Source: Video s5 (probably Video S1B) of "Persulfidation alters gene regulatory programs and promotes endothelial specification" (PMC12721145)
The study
The authors ask what sulfide, and the protein cysteine modification it causes (persulfidation), does in human induced pluripotent stem cells (iPSCs) and in cells directed to mesoderm. They add the fast-releasing polysulfide donor Na2S3 (1, 5 or 10 µmol/L, renewed every 24 h) or solvent.

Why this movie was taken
It is part of the live cell-cycle monitoring of iPSCs on matrigel, carrying the two lentiviral FUCCI reporters: mCherry-hCdt1 (red, normally G1) and mAG-hGeminin (green, normally S/G2/M); yellow/orange suggests both. Colours are overlaid on a grey transmitted-light image. IncuCyte, one field, one image every 4 h; printed clock 0 to 2 d. Scale bar 400 µm; field 1.75 x 1.29 mm. The caption does not state the treatment; as the second of a pair it may be the Na2S3-treated culture, but this and the dose are unsure.

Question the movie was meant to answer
How do cell number, colony coverage and the mix of red and green cells behave over two days in this culture?

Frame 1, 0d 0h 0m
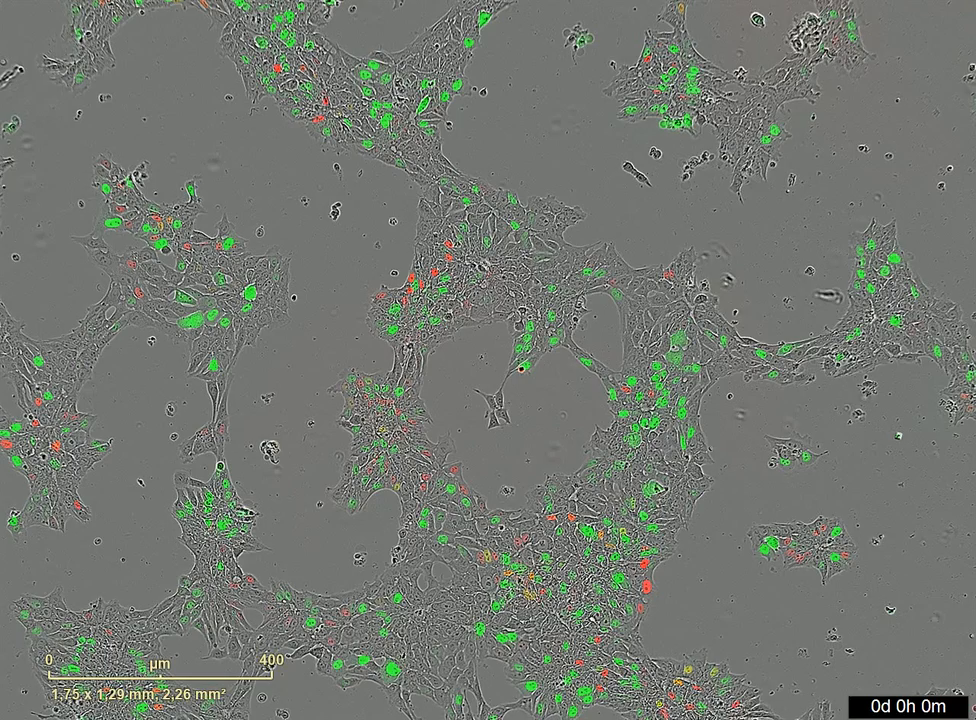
These human iPSCs grow as adherent sheets on matrigel, held together by cell-cell contacts and expanding mainly by division. Their FUCCI reporters read out two opposing protein-destruction systems. SCF-Skp2 removes the hCdt1 fragment once S phase begins, so mCherry-hCdt1 builds up in G1; APC/C removes the geminin fragment from late mitosis through G1, so mAG-hGeminin marks S/G2/M. Na2S3 would supply sulfane sulfur that can persulfidate reactive cysteines, so the experiment probes whether such chemistry shifts proliferation or phase balance, although this culture's treatment is uncertain.

At the start the cells form a subconfluent network covering a little under half the surface, with thin cellular bridges, a few isolated islands and spiky, protruding margins that leave ample room to spread. Among labelled nuclei, mAG-hGeminin outnumbers mCherry-hCdt1 about three to one, as expected for pluripotent cells, whose G1 is known to be short (PMC6782112); incomplete geminin destruction in G1, reported for mouse pluripotent cells (PMC3083515), could add to it. The few double-positive nuclei probably sit near the G1/S transition. Many cells show neither reporter. Early G1 can explain few of them, because in FUCCI human ES cells with mCherry the unlabelled phase mostly lasted under 10 min (PMC6782112); weak or silenced lentiviral expression is likelier, so labelled nuclei do not count all cells. A few unusually large geminin-positive nuclei could be polyploid or differentiating cells. Rounded, clumped bodies in the gaps are probably dead or detached cells.

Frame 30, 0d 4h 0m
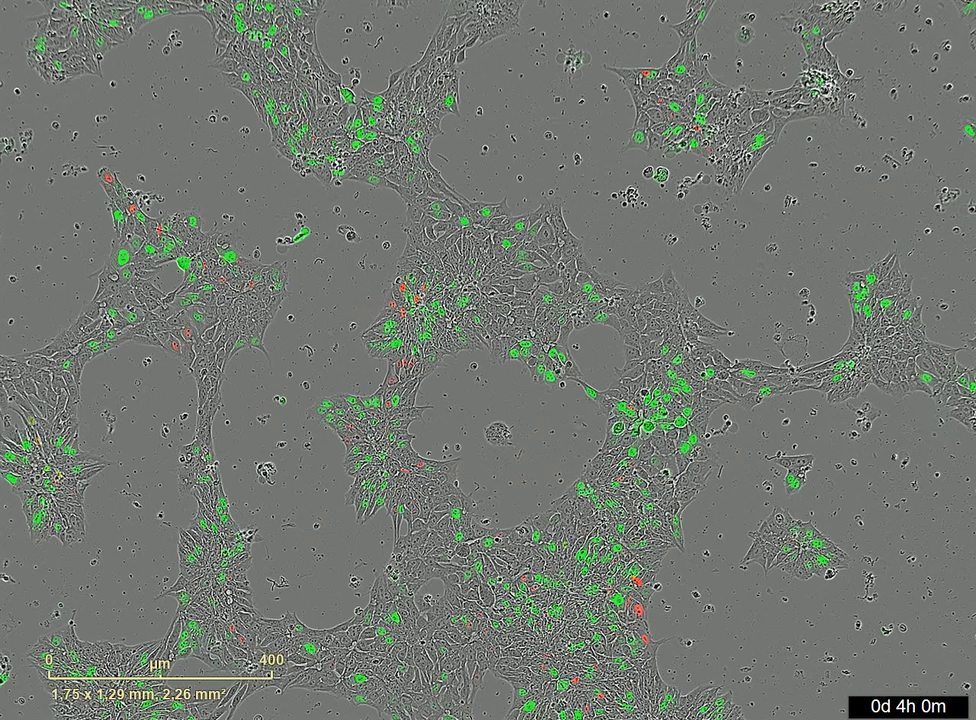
Over these four hours some G1 cells appear to have entered S phase: mCherry-hCdt1 nuclei fall to less than half (about 72 to 30), while mAG-hGeminin nuclei rise only slightly (about 220 to 237). The shift is easiest to see in the small isolated island and the dense central lobe, where a mixed population is now geminin-positive. Most double-positive nuclei have gone, which fits brief passage through G1/S, with SCF-Skp2 then clearing hCdt1. Individual cells cannot be tracked across a 4 h gap, however, and because geminin gains do not match the mCherry losses, a field-wide drop in the mCherry signal could contribute. The paper's companion iPSC culture shows the same drop, so it need not depend on this culture's treatment.

Coverage has hardly changed. The sheets are rearranging, with smoother concave margins and a fuller left-hand bridge, probably through actomyosin tension and cell migration. The few spread cells in the central gap have lost their thin link to the margin, and a rounded clump now sits where they were, so they most likely let go of the surface and contracted together.

The smallest island has shrunk, and rounded bodies and fine particles have multiplied. Poorly attached human iPSCs are known to die readily, but particles increase as much in the companion culture, so much of this may be debris settling.

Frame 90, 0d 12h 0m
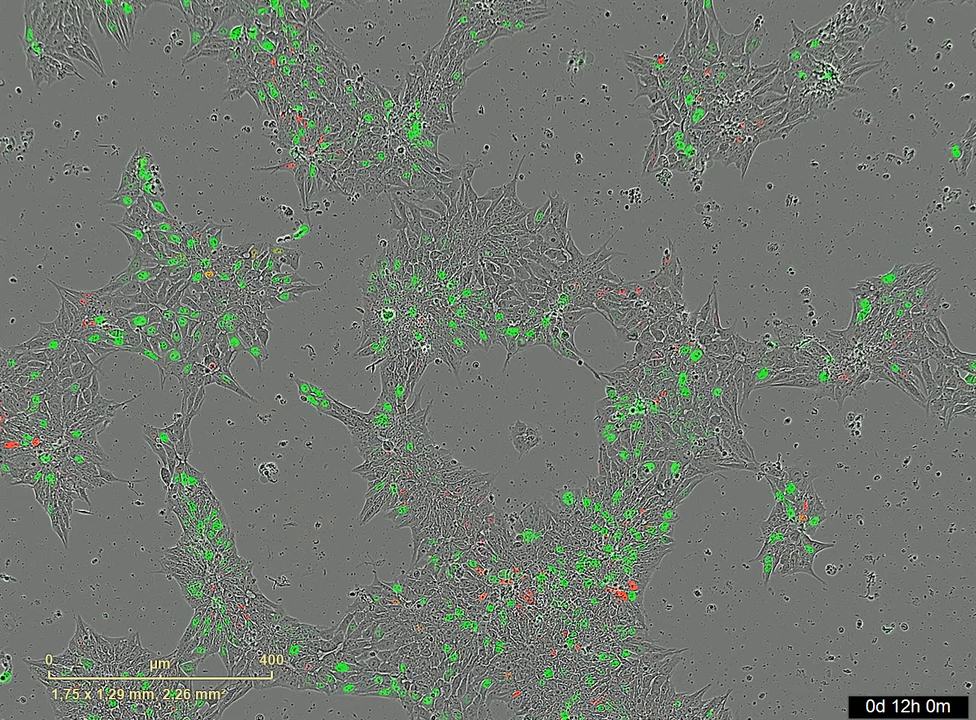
The cells are filling their gaps by migrating and probably by dividing, so coverage rises modestly. The two small islands next to the main sheet have merged and now reach almost to its margin, the small hole in the lower sheet has closed, and the central gap has narrowed by about a fifth. Margins that were smooth are spiky again, suggesting renewed protrusion; one finger of several geminin-positive cells extends into open space, so S/G2/M cells can take part in spreading. The left-hand bridge has thinned at its upper end, as if pulled from both sides.

mAG-hGeminin still predominates, but mCherry-hCdt1 nuclei have begun to return (about 30 to 39), notably in the dense lower sheet. Cells dividing back into G1 would explain this, although the number is still only about half that at the start. A large, rounded geminin-positive cell may be mitotic, or dying. Bright mCherry nuclei persist at one margin, possibly in prolonged G1.

The rounded clump in the central gap has stayed in place and become spiky, so its cells are probably alive and attaching again.

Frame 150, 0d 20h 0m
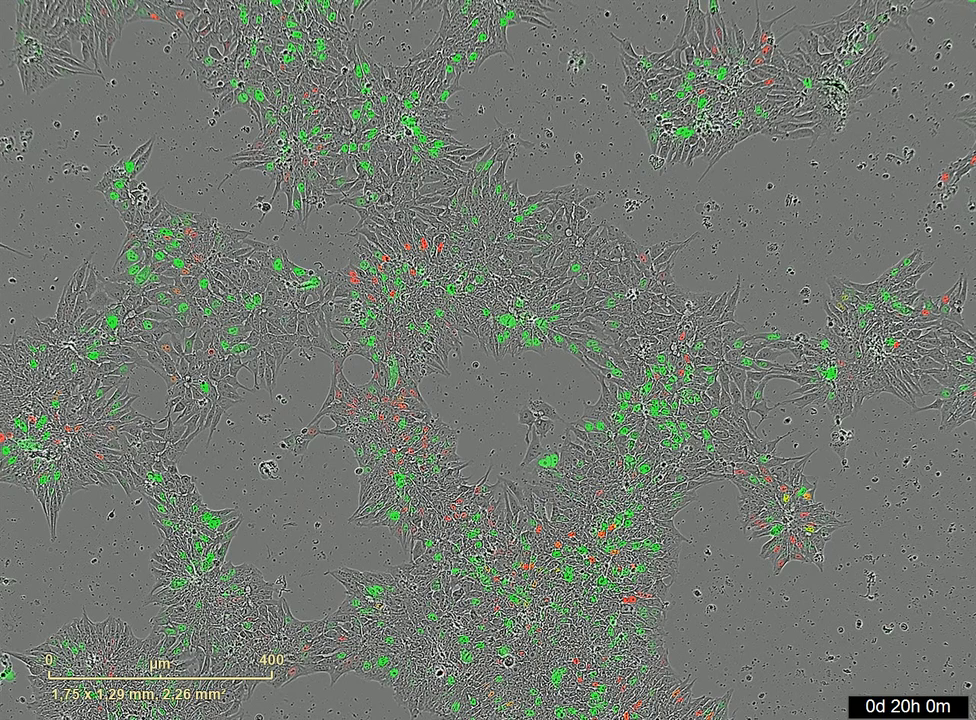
The cells are now both spreading and multiplying, and the larger sheets are joining into one. The left-hand sheet has fused with the central one, the narrow link between the upper and central sheets has broadened, the small lower-right island has joined the main sheet, and a round hole is enclosed where margins met. Dense regions are packed with smaller cells and more labelled nuclei, so division probably adds to migration. The left-hand bridge has reattached to the adjacent left sheet. The clump in the central gap has flattened into several spread cells, showing that rounding up had not killed them.

mAG-hGeminin still predominates (about 325 nuclei), but mCherry-hCdt1 nuclei have risen from about 39 to 99, especially along the left flank of the central gap. The lower-right island changed from mostly geminin-positive to mostly mCherry-positive, with a few double-positive cells probably nearing S phase. Related cells may be cycling in partial synchrony, having divided into G1, although local crowding could also lengthen G1; mCherry rises in the companion culture too, so the rise is not purely local. The cells at the far right margin went from geminin-positive through unlabelled to mCherry-positive, which fits mitosis and a return to G1 if they are the same cells.

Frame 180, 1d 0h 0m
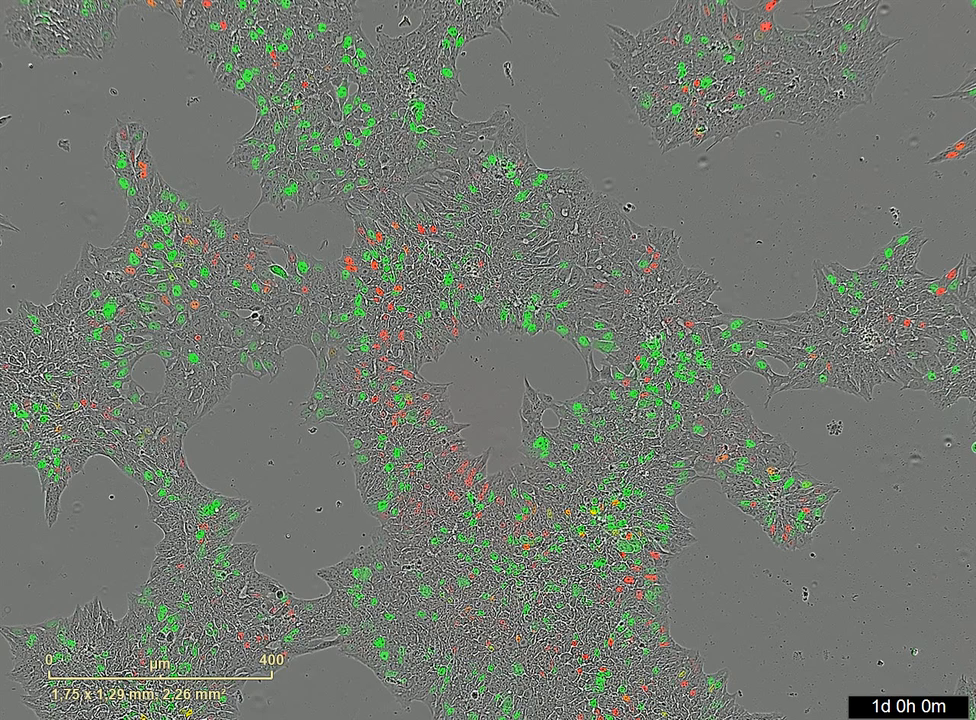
The cells are knitting into a flatter, more continuous sheet just as mCherry-hCdt1 reaches its highest level so far. mCherry nuclei rise from about 99 to 150, including the clusters along the central gap's left and lower edges, and mAG-hGeminin nuclei, still the majority, rise from about 325 to 395. Division can explain a rise in both. However, mCherry jumps at this same time in the companion iPSC culture and in both of the paper's dense cultures, so a field-wide gain in signal at the medium change probably contributes, and the G1 share may be overstated.

Nearly all loose particles and rounded clumps have vanished from the open areas at once, so a medium change is likely, matching the 24 h renewal. Most were therefore unattached, probably dead cells and debris. Margins are less spiky and cells fit more tightly together, here and in the companion culture; fresh medium could contribute.

The round hole by the left flank of the central gap has sealed, and the cells that had spread within that gap have joined its lower-right margin, trapping a small new hole, but the gap itself has not clearly shrunk. The left and central sheets share a broader junction. The lower-right island has regained many geminin-positive nuclei, suggesting its G1 cells are entering S phase and arguing against a lasting arrest there.

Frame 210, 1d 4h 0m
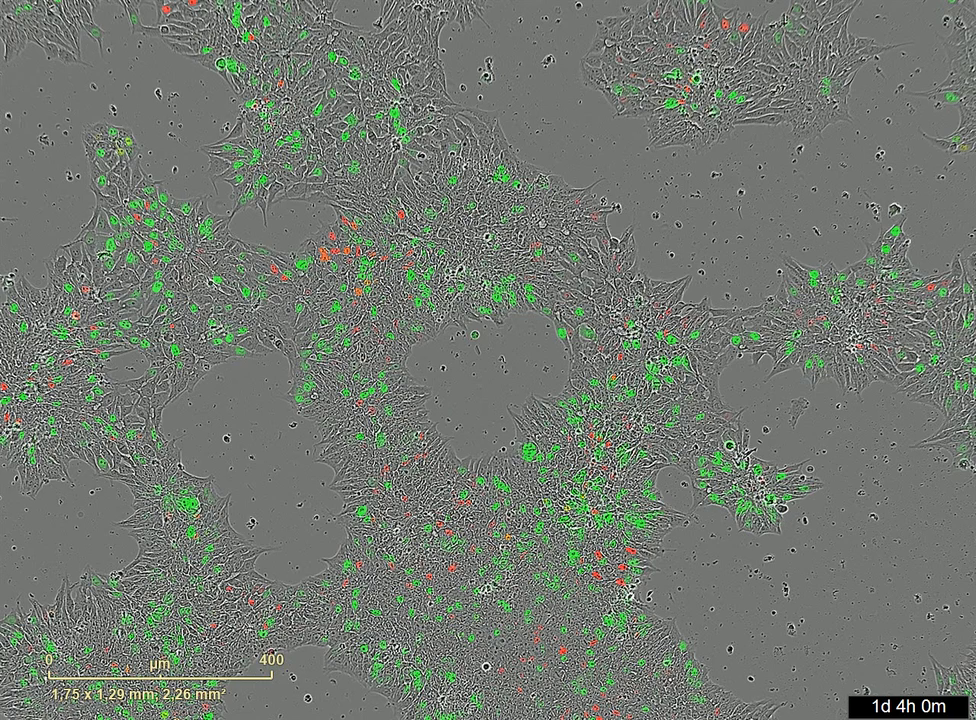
MCherry-hCdt1 nuclei fall again, from about 150 to 105, and in places this looks like G1 cells crossing into S phase. The mCherry band along the central gap's left and lower edges has thinned sharply while mAG-hGeminin nuclei have appeared on its left flank, and at the tip of the left sheet, nuclei that were mCherry-positive now show both reporters. The lower-right island has lost its mCherry nuclei and is geminin-positive, further evidence against a lasting G1 arrest there. Across the field, though, geminin-positive nuclei hardly increase (about 395 to 399), so a common crossing into S phase is not shown.

This resembles the first 4 h: mCherry falls as loose particles and rounded bodies reappear. The companion culture shows both dips and the same return of particles, so neither needs an effect specific to this culture. Fresh medium promoting S-phase entry, partial synchrony, or a signal that was transiently stronger just after the medium change could each explain the fall. The particles could be newly shed cells or settling debris.

Coverage changes little. Cells along many margins have elongated outward and become spiky, suggesting renewed protrusion and traction. The small trapped hole has closed, and the hole in the left sheet has narrowed to a slit.

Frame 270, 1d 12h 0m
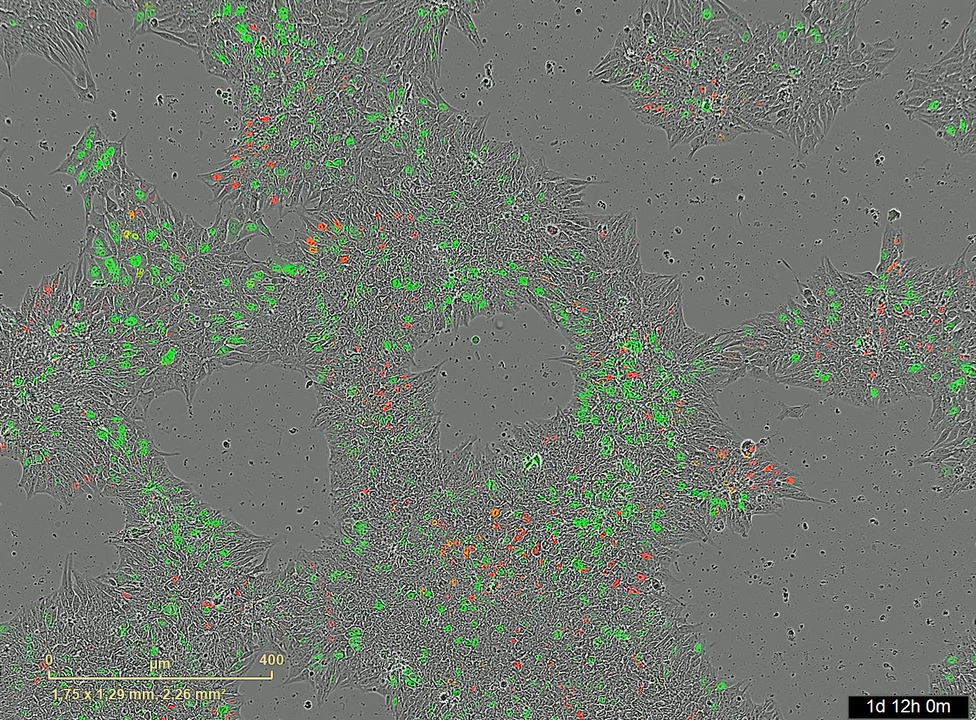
The cells keep cycling: mCherry-hCdt1 nuclei have risen again (about 105 to 163), as they did after the first-day dip, so G1 cells are being replenished, probably by division. The companion culture shows a similar rise. The lower-right island has swung back from geminin-positive to largely mCherry-positive, though its lower cells keep mAG-hGeminin. Its mCherry-rich states, at 0d 16-20h and now, lie about 16-20 h apart, which fits continued, partly synchronous cycling better than lasting arrest. At the left sheet's tip, double-positive nuclei have given way to geminin-only ones, as expected for entry into S phase. New double-positive cells in the dense lower sheet suggest others are approaching it.

mAG-hGeminin still predominates. Dense areas look more tightly packed, probably through continued division. The island, already attached, has broadened its junction with the main sheet and the left sheet's slit has closed, but the central gap mainly changes shape as its edges advance and retract. A large, lobed geminin-positive nucleus at the gap's lower margin, apparently the same one since about 0d 12h, now lies in a compact, refractile cell. Such long geminin positivity suggests a prolonged S/G2 or polyploid cell, now either mitotic or dying.

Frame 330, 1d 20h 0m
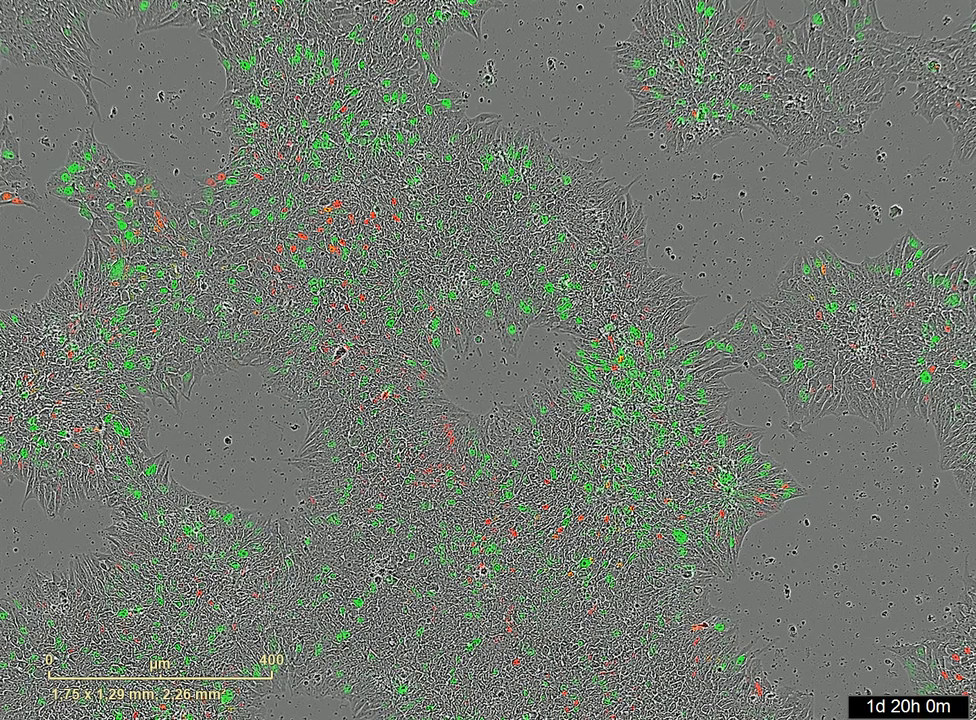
The cells are now closing the remaining gaps faster: the central gap is less than half its former area, the left-hand gap has shrunk, and the small hole between the upper and left sheets has sealed. Cells once stretched there are now tightly packed, so division as well as migration probably supplies the covering cells. The upper-right sheet has joined its neighbour at the far right, although its opposite tip has retracted, showing that tension still competes with spreading.

mAG-hGeminin still predominates and its nuclei increase (about 412 to 504), while mCherry-hCdt1 nuclei change little overall but turn over locally. The joined lower-right island passed through double-positive cells to a geminin-positive majority of about two to one, with many mCherry cells remaining, chiefly toward its tip, so its cells are less in step than at 1d 4h, when none was mCherry-positive. The mCherry patch on the upper sheet's left flank has thinned, but another has grown where the upper, left and central sheets meet. Small mCherry nuclei have appeared in the geminin-rich left sheet, probably newly divided daughters in G1. The large geminin-positive cell below the central gap had rounded up by 1d 16h and can no longer be recognised, having divided or died. A dark, refractile mCherry-positive body within the sheet suggests occasional death.

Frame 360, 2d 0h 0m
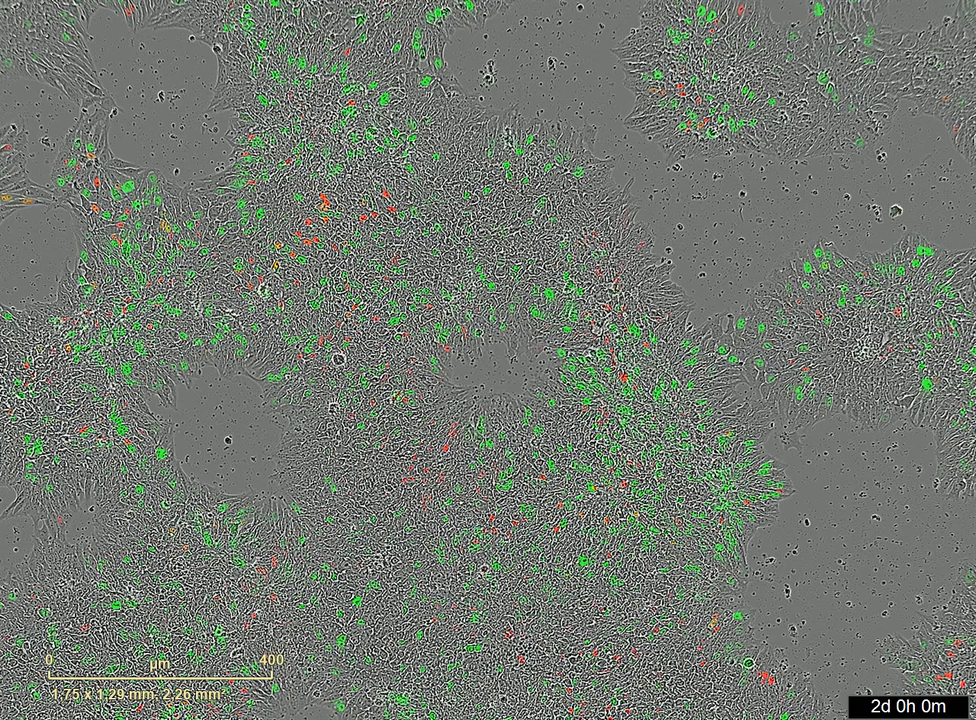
The cells end the second day still cycling and closing gaps. The central and left-hand gaps have shrunk again, and stretched cells now join the upper-left sheet to the left sheet's tip, so migration still bridges spaces ahead of dense packing. The lower-right lobe's tip, however, has pulled back slightly.

Most of the tip's mCherry-hCdt1 cells have given way to mAG-hGeminin cells, and those at the far-left edge have become double-positive, as expected when G1 cells approach and enter S phase. Small mCherry nuclei have increased along the main sheet's right flank, probably daughters returning to G1. The patch on the upper sheet's left flank has thinned further, whereas the junction of the upper, left and central sheets keeps its mCherry cells, as in every image since 0d 20h. Prolonged G1 there, or steady replacement by neighbours entering G1, could explain this.

The refractile body within the sheet has rounded and lost its mCherry signal, strengthening the case for death.

Over two days coverage rose from a little under half to roughly four-fifths, and labelled nuclei rose about 2.4-fold, while geminin-positive cells kept predominating. This argues against lasting population-wide G1 arrest. The companion culture expanded similarly, with a similar course of mCherry, but with neither treatment confirmed no effect can be assigned to Na2S3.

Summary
These human iPSCs expand as adherent sheets that combine division, migration and cell-cell fusion of margins. FUCCI reports their cycle through opposing degradation: SCF-Skp2 removes hCdt1 from S phase, and APC/C removes geminin from late mitosis through G1. At 0d 0h the cells formed a subconfluent network in which mAG-hGeminin outnumbered mCherry-hCdt1 about three to one, as expected from a short pluripotent G1. mCherry-hCdt1 nuclei fell by more than half by 0d 4h, began to return by 0d 12h and peaked at 1d 0h, then dipped at 1d 4h, rose again to 1d 16h and eased slightly by 2d 0h. Cells spread in the central gap apparently rounded up by 0d 4h and spread again by 0d 20h. Most sheets joined by 0d 20h, and loose bodies vanished at 1d 0h, probably at a medium change. Margins alternated between smooth and spiky as tension and protrusion shifted. From 1d 12h to 2d 0h the cells packed tightly and the central and left-hand gaps shrank markedly. A few cells probably died, but expansion outpaced loss.

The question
Coverage rose from a little under half the field to about three-fifths at 1d 0h and roughly four-fifths at 2d 0h, modestly by 0d 12h and fastest after 1d 12h. Labelled nuclei rose about 2.4-fold (roughly 290 to 710), probably an undercount where cells are crowded, and many cells carry no label. mAG-hGeminin cells predominated throughout, with mCherry-hCdt1 at about a tenth to under a third of labelled nuclei: 25% at 0d 0h, 11% at 0d 4h, 28% at 1d 0h and 21% at 2d 0h. The movie therefore answers the question largely: it shows expansion, supports continued cycling and argues against lasting population-wide G1 arrest. It cannot give cycle length or rule out a modest delay. The companion iPSC culture (mmc4) also expanded (labelled nuclei about 2.9-fold) with mCherry rising and falling at nearly the same times. With treatments unconfirmed and one field each, the small differences cannot be assigned to Na2S3.

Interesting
1. Neighbouring cells seem to cycle in partial synchrony. The lower-right island was mCherry-rich at 0d 16-20h and 1d 12h, and lacked mCherry at 0d 4h and 1d 4h. Shared ancestry could help, since human ES sister cells tend to share G1 length (PMC6782112). However, its mCherry-free states coincide with dips across both iPSC cultures, so a common cue or signal change may contribute. Confidence is moderate to low, with few cells and 4 h sampling. Imaging every 10-15 min with lineage tracking would test it.

2. mCherry-hCdt1 was relatively high in the particle-poor images at 0d 0h and 1d 0h and lower 4 h later. The companion iPSC culture did the same, and mCherry also jumped at 1d 0h in both dense cultures, so a donor-specific effect is not needed. Fresh medium could promote S-phase entry, or detection could be transiently stronger just after handling. The dips are clear but their cause is not, because field-wide geminin counts barely rose in return. Staggered medium changes with and without Na2S3, EdU pulses and imaging of a constitutive fluorescent nuclear marker would separate these.

3. Unusually large geminin-positive nuclei were commoner at 0d 0h than at the end. One beside the central gap apparently stayed geminin-positive from 0d 12h to 1d 16h, then rounded and was gone by 1d 20h. Such cells could be polyploid, differentiating or held in S/G2 before dividing or dying, and crowding also shrinks nuclei. Confidence is low. DNA-content measurement, OCT4 staining and tracking would distinguish these.

